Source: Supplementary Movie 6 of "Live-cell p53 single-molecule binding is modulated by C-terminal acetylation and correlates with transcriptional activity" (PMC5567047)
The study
The authors track single p53 molecules in living human cancer cells, with or without DNA damage by ionizing radiation, to measure how p53 moves and binds chromatin, and compare this with transcription of target genes.

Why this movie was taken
It belongs to a set comparing wild-type p53 with HaloTag-p53mSB, a mutant previously reported to be unable to bind specific DNA sites, each with and without irradiation. Here H1299 lung carcinoma cells, which lack their own p53, stably express the mutant and are in basal conditions (not irradiated). A sparse subset of molecules carries the fluorescent HaloTag ligand TMR, shown in grey; spots are labelled molecules. Inclined illumination, 561 nm laser, 5 ms flashes. Single panel, 25 frames per second, shown in real time; printed clock 0 to 12 s. The cyan outline is not explained in the text; it probably marks the nucleus. No scale bar; camera pixel 145 nm, but the frames may be enlarged.

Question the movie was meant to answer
How do individual molecules of this p53 mutant move in the cell without induced damage, and do any stay in place, and for how long?

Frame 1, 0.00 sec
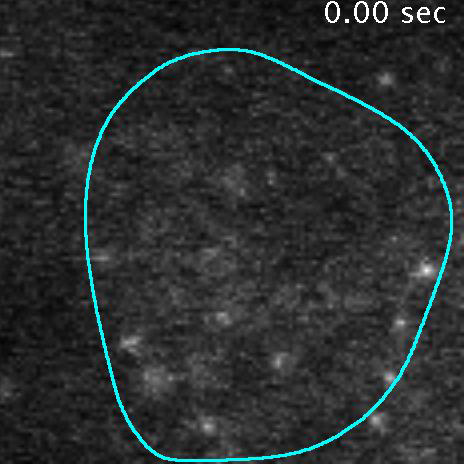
P53 is a tetrameric transcription factor that finds its target genes by diffusing through the nucleus and repeatedly testing chromatin. Its core domain recognizes specific response elements, while its basic C-terminal tail makes brief, sequence-independent contacts with DNA. In unstressed cells with wild-type p53, MDM2 normally keeps the protein scarce; radiation stabilizes and modifies it, and target genes switch on. These H1299 cells lack their own p53, so the mutant cannot form mixed tetramers with a normal copy. If specific recognition is lost, what should remain is diffusion plus short nonspecific contacts, making this unirradiated cell a baseline for judging how much of p53's binding needs its target sequences.

At the start, roughly ten TMR-labelled molecules stand out in the probable nucleus, several along one side and others scattered through the lower half, above a faint haze that probably comes from out-of-focus or fast-moving molecules. Some spots are compact, as expected for a molecule that hardly moved during the 5 ms flash; others are broad or smeared, through motion or defocus. A few lie outside the outline, perhaps cytoplasmic p53 or unbound dye. One flash cannot separate bound from diffusing molecules; persistence at one position across successive frames, 40 ms apart, will be the test.

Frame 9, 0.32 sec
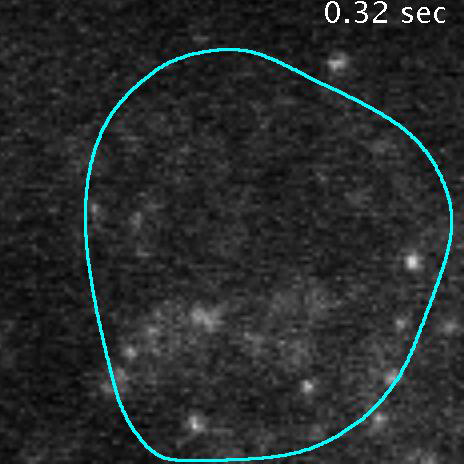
Most of the mutant p53 is diffusing freely, but a few molecules already outlast the 40 ms test. In the left and central parts of the nucleus, compact spots and broad clouds are replaced by a new arrangement almost every frame. Sparse molecules are probably crossing the thin focal plane faster than single tracks can be followed by eye.

By contrast, three dim spots along the lower right nuclear edge hold position throughout these 0.32 s, and one near the bottom stays close, shifting only slightly. They could be molecules held on peripheral chromatin through nonspecific DNA contacts or partner proteins. However, one lies on or just outside the outline, so attachment to the envelope, cytoplasmic structures or stuck dye is equally possible. Constancy at the edge does not yet prove DNA binding.

The bright molecule near the right edge is not the one seen at the start: that spot vanished, and a molecule appeared nearby by 0.28 s, so it has persisted only about 40 ms so far.

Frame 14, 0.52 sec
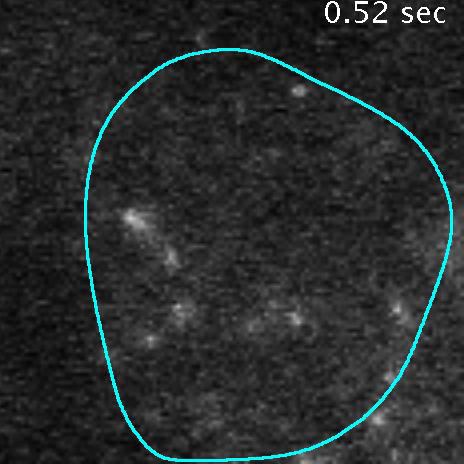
The mutant p53 pool is still dominated by diffusion, with occasional pauses of a few frames. In the left-central nucleus, a compact molecule appears at 0.36 s; if the spots over the next three frames are the same one, it moves roughly a twentieth to a tenth of the nuclear width per 40 ms, too far for bound chromatin. The long streak there now may be a fast molecule, but it is long for a 5 ms flash, so overlapping molecules are more likely.

The molecule near the right edge wandered until 0.40 s, then disappeared by diffusion out of focus or bleaching. Just inside the upper right border, one molecule stays nearly in place from 0.44 s, perhaps a brief nonspecific contact.

All three lower-right edge spots have now held for about half a second, one of them just outside the outline. Beside the uppermost, a second molecule lies about 4% of the nuclear width away at 0.52 s, so the smear there is better explained by a visitor than by release of the held molecule. The candidate near the bottom blurred by 0.36 s, weakening the case that it was bound.

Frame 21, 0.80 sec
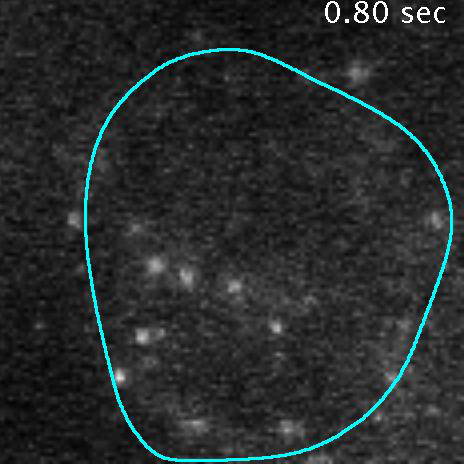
Some mutant p53 molecules now move slowly enough to follow, showing a range of mobility rather than simply free or bound states. Two compact molecules appear in the lower-left centre at 0.56 s. If each is one molecule, the left one drifts toward the nuclear edge until 0.80 s, by roughly 2 to 6% of the nuclear width in most steps, too far for chromatin-bound protein. The right one slows and lingers within a few percent from 0.64 to 0.76 s, perhaps through brief nonspecific DNA contacts or local crowding.

The earlier streak separates into distinct spots by 0.56 to 0.60 s, supporting overlapping molecules. The upper-right molecule held for about 0.24 s, until 0.68 s, and was gone by 0.72 s, through unbinding, defocus or bleaching.

All three lower-right edge spots have lasted 0.8 s, but their location keeps DNA binding uncertain. The uppermost is alone again by 0.60 s and stays within about 1.5%, so its neighbour at 0.52 s was only passing.

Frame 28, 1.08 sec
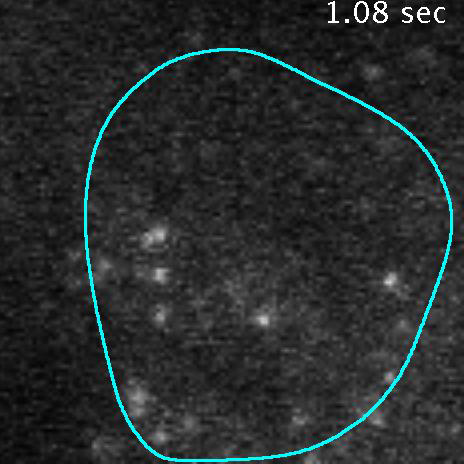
An interior molecule of the mutant p53 now gives the clearest sign so far of a short hold in the nucleus, while the pool around it keeps diffusing. Near the centre, a compact molecule stays within about 1% of the nuclear width from 0.80 to 0.96 s. By 1.00 s the spot is blurred and displaced about 5%, then compact again, creeping by roughly 2% per step to 1.08 s. If it is one molecule, it probably let go of a brief nonspecific DNA contact and was slowed again nearby; exchange with a neighbour is possible. Another spot in the left-central cluster may hold from 0.96 s, but molecules overlap there.

The molecule that had drifted toward the left edge was not captured: the likeliest match lies about 5% away by 0.84 s, back toward the interior.

All three lower-right edge sites remain occupied beyond 1 s. This outlasts every interior hold seen so far, so they are probably a distinct class, perhaps not chromatin-bound at all.

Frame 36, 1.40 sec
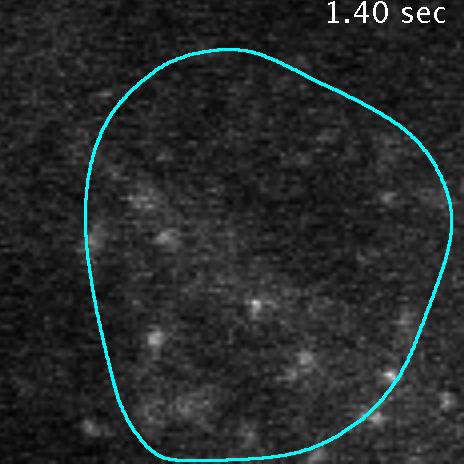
The mutant p53 still makes interior holds of a few tenths of a second without induced damage, and one now rivals the earlier central example. In the left-central nucleus, a spot stays within about 2% of the nuclear width from 1.12 to 1.40 s, despite overlap at the start and blurring at the end. A short nonspecific DNA contact, perhaps through the C-terminal tail, or binding to a chromatin-bound partner would explain this.

The central molecule was slowed rather than firmly held: it lingers until 1.28 s but makes steps of up to about 3%. By 1.36 s a second spot lies beside it, and one remains between those two positions at 1.40 s, so its identity is lost. In the upper right, another molecule creeps toward the border from 1.20 s, while one in the lower left jumps 4 to 6% per step before it is lost by 1.36 s.

All three lower-right edge sites remain occupied at 1.40 s.

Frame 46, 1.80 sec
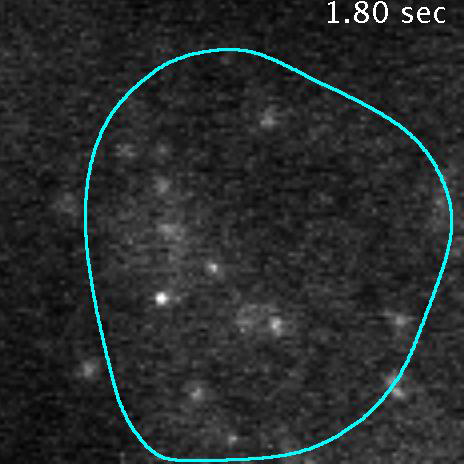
Some interior molecules of the mutant p53 hold longer than the earlier examples suggested, though most still diffuse. The left-central hold did not end with the blurring at 1.40 s: its site stays occupied within about 2% of the nuclear width until 1.72 s, about 0.6 s in all. Other molecules pass close by, so a swap is possible. By 1.80 s the nearest spot is blurred and about 3% away, consistent with release.

In the lower left, another molecule holds within about 1% from 1.60 to 1.80 s, tight enough for a nonspecific contact with chromatin. Between these sites, one molecule creeps by 1 to 4% between sightings from 1.52 s, slowed but not fixed. The central position, occupied on and off by crowding molecules, loses its spot by 1.80 s.

The uppermost lower-right edge site persists. The middle one flares at 1.72 s, probably through a visitor, then is dim; the lowest is not distinguishable at 1.80 s, so these attachments may be ending.

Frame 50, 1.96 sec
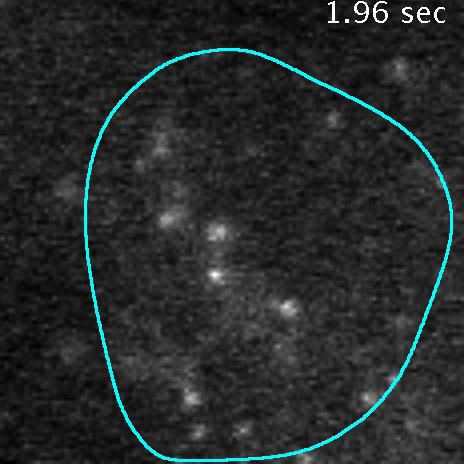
The mutant p53 molecules keep switching between mobile and slowed states, and a lower-left hold outlasts the passing molecules around it. The molecule held since about 1.56 s stays within about 1.5% of the nuclear width through 1.92 s and shifts only about 2% by 1.96 s. A nonspecific contact or a chromatin-bound partner could retain it. The brightest compact molecule at 1.80 s, left of centre, was not held: it moved about 5% to get there and the nearest spot is blurred and 3% away 40 ms later.

The molecule creeping since 1.52 s still shifts by roughly 1.5 to 2.5% per step, so it is slowed but not fixed. Another, just below the nuclear centre, holds within about 1% from 1.80 to 1.92 s, then shifts by about 5% in the last 40 ms; one step cannot show whether it has let go. In the upper nucleus, likely one molecule travels up to 10% per step, then slows by 1.96 s.

The uppermost lower-right edge site stays occupied within 1% in every frame, though dimmer from 1.92 s. The middle one, near the outline, has fallen to about half its earlier brightness and is missed at 1.92 s, as if one of two labels had gone; the lowest has been empty since 1.76 s, ended by bleaching or release.

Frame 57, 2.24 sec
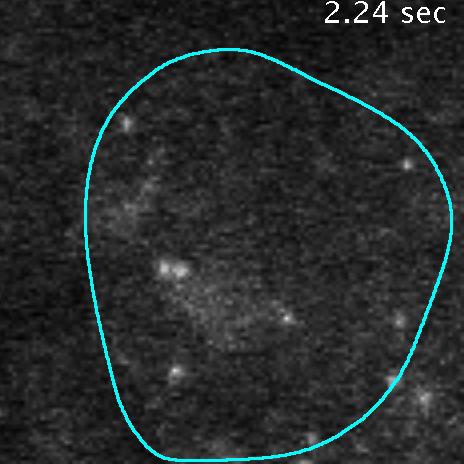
Several mutant p53 molecules are now in the slowed state rather than firmly held, probably through repeated nonspecific DNA contacts or crowded chromatin. The bright molecule left of the nuclear centre, probably the one creeping since 1.52 s, drifts leftward by about 2 to 3% of the nuclear width per step. From 2.08 s another molecule nears it, closing from about 12% to 4%. This is still too far apart to show binding between them, so chance is enough to explain it.

The molecule below the centre probably wanders about 7% away and back, ending near its start: a return, not a hold, so it has stayed slow. The lower-left molecule, held for about half a second, stays within about 1.5% from 2.00 to 2.08 s, then creeps upward by 1 to 2.5% per step, as if its contact had loosened without freeing it completely.

At the lower-right edge, the uppermost site remains occupied within 1% in every frame. The dimmer site near the outline is also occupied in most frames to 2.24 s, so whatever holds these molecules acts over seconds, unlike the interior contacts.

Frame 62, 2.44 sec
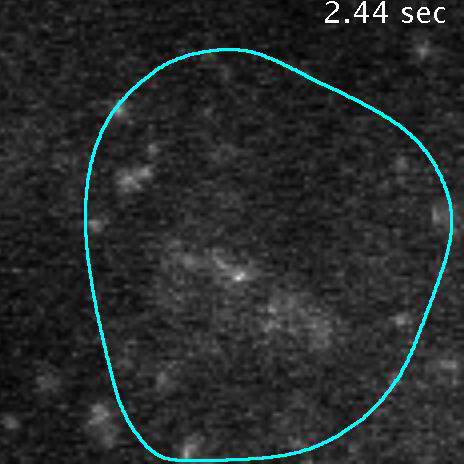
Several slowed mutant p53 molecules now return to diffusion after holds too short for a stable complex, as expected of brief nonspecific DNA contacts. The close pair left of the nuclear centre overlaps as one brighter spot at 2.28 and 2.32 s; by 2.36 s a single compact molecule remains, supporting chance proximity over lasting association. That site stays occupied within about 1% of the nuclear width from 2.24 to 2.36 s, then its nearest spot is blurred and about 5% away. A molecule seen about 15% to its right at 2.36 s may be the departed partner or a newcomer; it moves 4%, then 2%.

The lower-left molecule stays within about 2% until 2.36 s, then moves roughly 3% per step and dims. The one below the centre pauses only from 2.32 to 2.36 s before dissolving into haze, through release or defocus.

The uppermost lower-right edge site remains occupied throughout. The site near the outline is dimmer and missed in one frame, but still occupied within about 1% at 2.44 s.

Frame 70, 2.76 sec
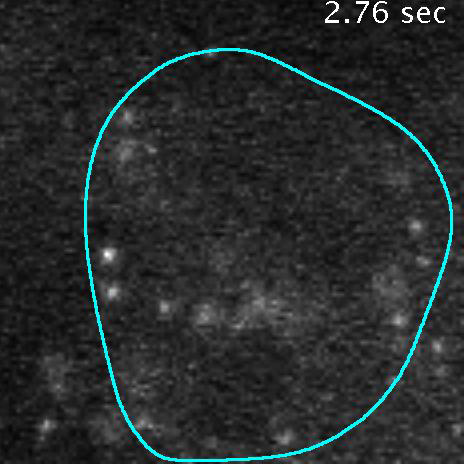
The mutant p53 still shows a continuum from fast diffusion to near-arrest, and the clearest new case is a molecule that slows as it leaves the right nuclear edge. If it is one molecule, it moves inward from 2.48 s by about 2% of the nuclear width per step, then stays within about 1.5% from 2.64 to 2.76 s. A passing nonspecific DNA contact or denser chromatin could do this; a neighbour just below, seen from 2.72 s, may be pausing too.

The central pool dissolves into haze by 2.56 s, as expected of molecules diffusing freely or out of focus. Molecules in the upper left remain in the same small region but keep changing places, so that cluster is no stable binding site. Two bright, compact molecules inside the left edge are new at 2.76 s and not yet tested for persistence.

The uppermost lower-right site has been occupied within about 1% for the whole 2.76 s so far. The dimmer one near the outline has also kept its place for 2.76 s, with only short gaps, so two attachments at the periphery are outlasting every interior hold.

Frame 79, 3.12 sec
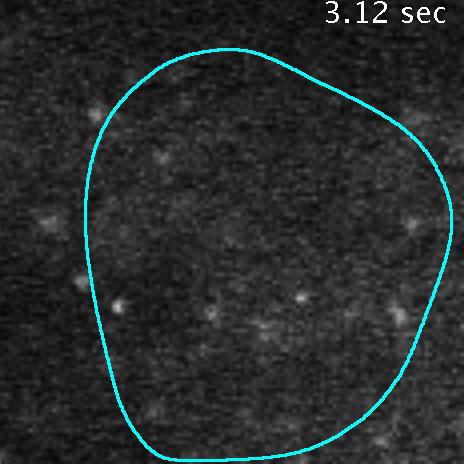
Slowed molecules of the mutant p53 meet and part again inside the left nuclear edge, without forming a stable complex. Of the two compact molecules there, the upper stays within about 2% of the nuclear width until 2.88 s and is gone by 2.96 s: a brief contact at most, ended by release, defocus or bleaching. The lower is probably the one that blurs, moves inward and then lingers within about 2.5% from 2.96 to 3.12 s. A third creeps toward it, coming within about 4% at 3.00 s. They are about 9% apart 40 ms later, and only one remains at 3.12 s. Identities could have swapped, but chance proximity explains this.

The right-edge molecule, slowed since 2.64 s, stays within about 5% overall and 2% from 2.88 to 3.04 s. That fits repeated weak DNA contacts or confinement better than firm binding. The upper-left cluster has dispersed by 2.88 s.

At the lower-right periphery, the site near the outline is empty from 2.80 s, within one frame of its last sighting, so bleaching or sudden release ended it. The uppermost site stays occupied within about 1% through 3.12 s, still unlike any interior hold.

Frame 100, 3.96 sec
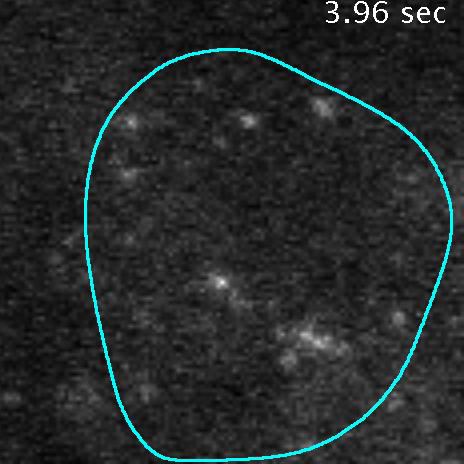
Two mutant p53 molecules now pause close together in the lower-central nucleus, and both then shift, as expected for short nonspecific DNA contacts rather than lasting complexes. The upper one, near its 3.12 s position, has a match in every frame within about 2% of the nuclear width until 3.60 s, a pause of about half a second, then drifts about 4% away by 3.68 s and moves off. The lower one holds within about 3% from 3.28 to 3.64 s, then lies about 5% away at 3.68 s. From there a spot stays within about 2% through 3.96 s, so the same molecule may have been caught again nearby. Continuity from frame to frame makes replacement by chance less likely, though it cannot exclude it.

The elongated signal there at 3.96 s resolves into several knots, so it is probably overlapping molecules rather than one moving during a flash. The compact left-edge molecule is gone by 3.28 s, while spots newly seen in the upper nucleus are untested for persistence.

The uppermost lower-right site remains occupied within about 1.5% in every frame to 3.96 s. Its unusual duration sets it apart, but still does not identify what holds it.

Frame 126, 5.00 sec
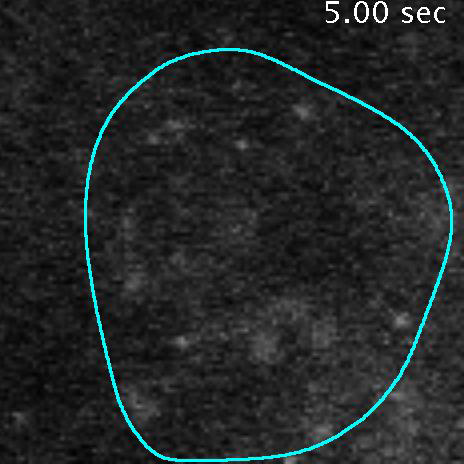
The mutant p53 pool keeps exchanging while one interior molecule makes the longest firm hold seen so far inside the nucleus. The lower-central knots separate by 4.12 s, confirming overlap. One site among them, occupied since 3.68 s, has a spot in every frame within about 3% of the nuclear width, and within about 1% from 4.24 to 4.60 s; it blurs at 4.64 s and is gone at 4.68 s. Nearly a second in place fits a chromatin contact or a bound partner better than free diffusion, although molecules crossing the cluster before 4.24 s could have been swapped.

The bright molecule left of centre may be one that moves toward the left edge by 5 to 8% between sightings until 4.48 s, so it is mobile. The upper-left and upper-central spots were not holds. Compact molecules thin out from about ten to about five per frame after 4.3 s; the lowest count, at 4.84 s, lasts a single frame, so it is ordinary fluctuation in which molecules happen to be in focus.

The uppermost lower-right site persists within about 1.5% to 5.00 s. On the lower border, another site stays occupied within about 2.5% in nearly every frame from 4.08 to 5.00 s, so prolonged holding again favours the periphery, where attachment to something other than chromatin remains possible.

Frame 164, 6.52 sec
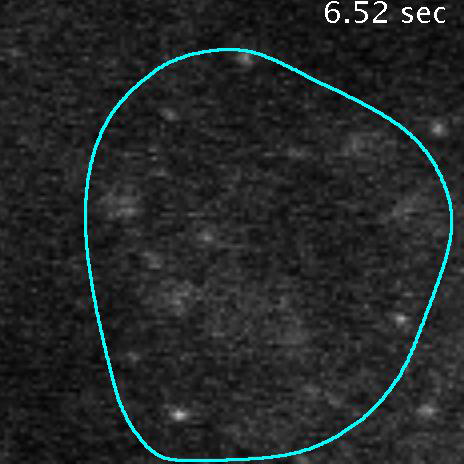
The mutant p53 keeps exchanging within the nucleus, and no firm interior hold survives this interval. The best candidate, in the lower left, drifts within about 3% of the nuclear width from 4.92 to 5.32 s, shifts at 5.36 s and is gone at 5.40 s. The bright molecules at 5.24 s have no fixed match afterwards. The left-central region is often revisited, but its spots shift by roughly 5 to 8%, which fits passing molecules or exchange better than a stable complex on DNA.

By contrast, the uppermost lower-right site stays occupied within about 1.5% through 6.52 s. The earlier lower-border molecule is largely gone after 5.00 s, but a second site about a tenth of the nuclear width along that border, on or just outside the outline, stays dimly occupied within about 1.5% through 6.52 s. It could be nuclear-envelope or cytoplasmic attachment as easily as chromatin.

A molecule seen just inside the left border at 5.68 s is probably the one that appears just outside it from 5.76 s and moves about 3 to 4% per step, so it was mobile at or across the envelope; the spot at 6.00 s merely lies near its earlier position. The bright lower-left molecule at 6.52 s is untested.

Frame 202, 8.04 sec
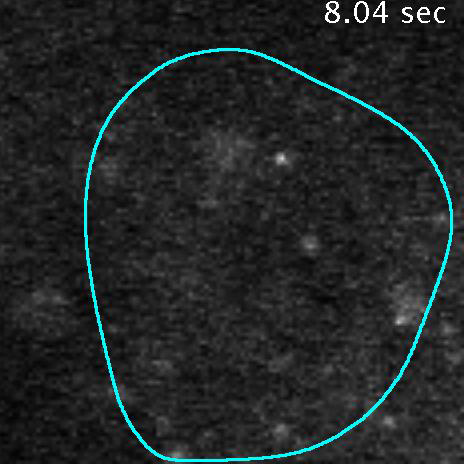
The mutant p53 again shows an interior hold of more than half a second, while most of the pool keeps exchanging. Right of the lower centre, a molecule arrives by 6.80 s, stays within about 1% of the nuclear width in every frame from 6.88 to 7.52 s, then loosens, shifting by about 3% at 7.56 s and wandering until 7.84 s. A nonspecific DNA contact or a chromatin-bound partner could hold it and let it go in this way. Just inside the right edge, by contrast, a molecule roams over about 8% between 7.28 and 7.80 s and only passes the same place repeatedly: slowed or confined, not bound. Near the bottom, a site is occupied within about 2% from 7.24 s to now.

The bright lower-left molecule from 6.52 s was no hold, and the compact upper pair at 6.76 s had moved on by 6.80 s. The uppermost lower-right site stays within about 1% through 8.04 s, when haze beside it is probably a diffusing neighbour.

Across the movie so far, molecules almost never enter two rounded areas, one just above and right of the centre and one in the lower nucleus. These are probably nucleoli, from which p53 is largely excluded. One of two compact upper-central molecules at 8.04 s now lies within the upper area.

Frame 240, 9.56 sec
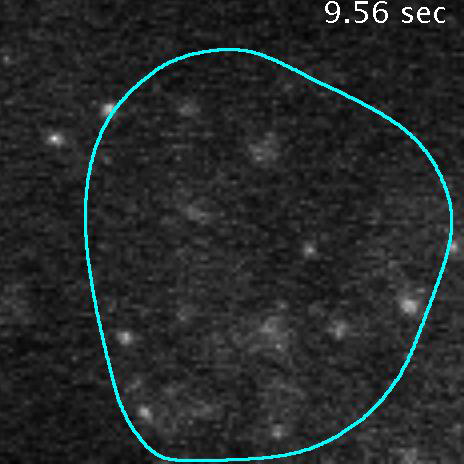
The mutant p53 now shows three different kinds of persistence: a firm hold near the bottom, the sudden end of the long lower-right hold, and a molecule caged while still moving. Near the bottom, inside the outline, a site stays occupied within about 2% of the nuclear width in almost every frame from 7.24 to 9.56 s, about 2.3 s. This continuity makes repeated swaps unlikely; retention on chromatin by nonspecific DNA contacts or a partner could explain it.

At the uppermost lower-right site, the spot is present in every frame to 8.28 s and gone at 8.32 s. Loss within 40 ms after more than 8 s fits bleaching of the label or unbinding. From 9.32 s another compact molecule lingers about 4% away, so that neighbourhood slows molecules again.

The molecule inside the upper p53-poor area does not leave. It steps by about 4% per 40 ms, yet stays within a patch about a tenth of the nuclear width across from 7.96 to 9.56 s, with almost no other molecule around it. Such movement without escape suggests confinement, perhaps inside a nucleolus or a small nuclear body, rather than binding. The other upper-central molecule moves off by 8.08 s, probably by diffusion.

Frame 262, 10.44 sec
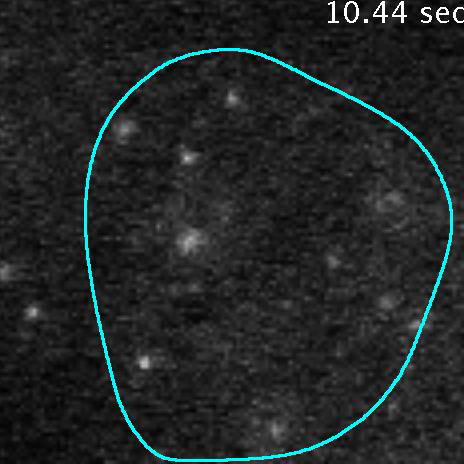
The mutant p53 extends its longest hold inside the outline to over 3 s, while a second long-lived molecule stays caged rather than bound. The dim site near the bottom of the nucleus remains occupied within about 2% of the nuclear width in nearly every frame through 10.44 s. Retention on chromatin by nonspecific contacts or a partner looks plausible, though a nonchromatin attachment is not excluded. Right of centre, within the p53-poor area, one molecule still jumps by about 4% per frame but never leaves its patch, now for about 2.5 s: it is confined, perhaps in a nucleolus or nuclear body.

Shorter pauses continue elsewhere. Just inside the lower-left border, a molecule holds within about 2% from 10.12 s; at the upper-left border another stays within about 3% over the same period; and in the upper nucleus a third lingers within about 3% from 10.00 to 10.40 s, then shifts by about 4%.

At the lower-right edge, the second molecule creeps about 5% toward the border between 9.56 and 10.04 s, then stays within about 2% until 10.32 s. It lies 3 to 4% from the original site, which stays empty apart from brief visits, so the 8.28 s loss was real.

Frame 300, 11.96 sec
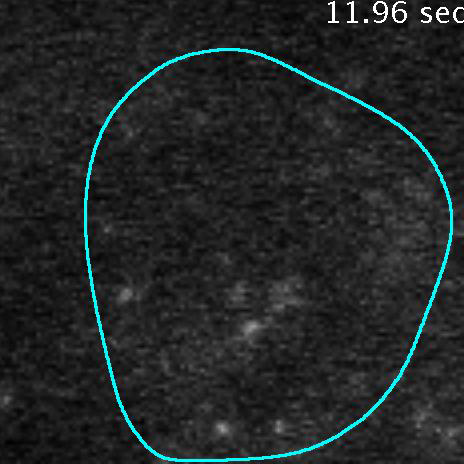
The mutant p53 nears the end of the movie with one exceptional hold against a pool that keeps moving. The dim site near the bottom of the nucleus is occupied in every frame within about 2% of the nuclear width through 11.96 s, about 4.7 s since 7.24 s. A molecule retained on chromatin through nonspecific contacts or a partner remains plausible, but the site lies only about 8% of the nuclear width from the border, so attachment to the envelope remains possible.

The confined molecule right of centre is last seen at 11.04 s, after about 3.1 s in its patch; bleaching, escape or defocus could have ended it. Other holds end sooner: the lower-left molecule has shifted about 4% by 10.68 s and is gone at 10.76 s, the upper-left border molecule leaves its place after 10.72 s, and the second lower-right molecule cannot be followed after 10.44 s. Compact interior molecules are scarce from 11.20 to 11.44 s, then several reappear, so exchange continues despite bleaching.

This undamaged cell therefore shows mostly mobile mutant p53, with pauses of tenths of a second and rare longer ones. Only comparison with wild type can show what specific binding adds.

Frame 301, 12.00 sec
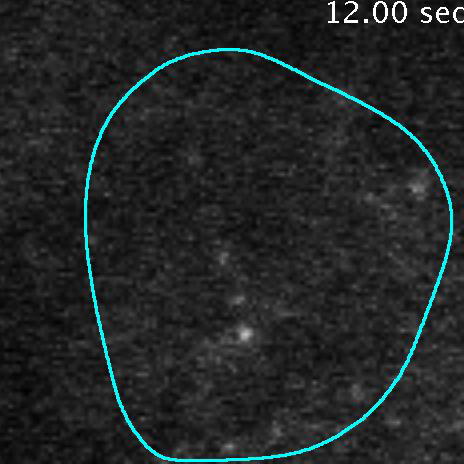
The mutant p53 pool keeps exchanging in this last 40 ms, with mobile, slowed and held molecules side by side. The compact molecule near the left edge is gone, and the broad haze right of the lower centre disperses, through diffusion, defocus or bleaching. The brightest molecule, just below the centre, shifts about 3% of the nuclear width and becomes compact. If it is the same one, it is slowed rather than firmly held. The blurred spot above it also sharpens within about 2%, but one step cannot establish binding.

Near the bottom, the dim held molecule is still present, within about 1% of its place, so its hold of about 4.8 s is cut off by the end of the recording rather than by release. The brighter spot beside it at 11.96 s had only just appeared there and has no match closer than about 5% now; it was a passing molecule and does not put the identity of the long hold in doubt.

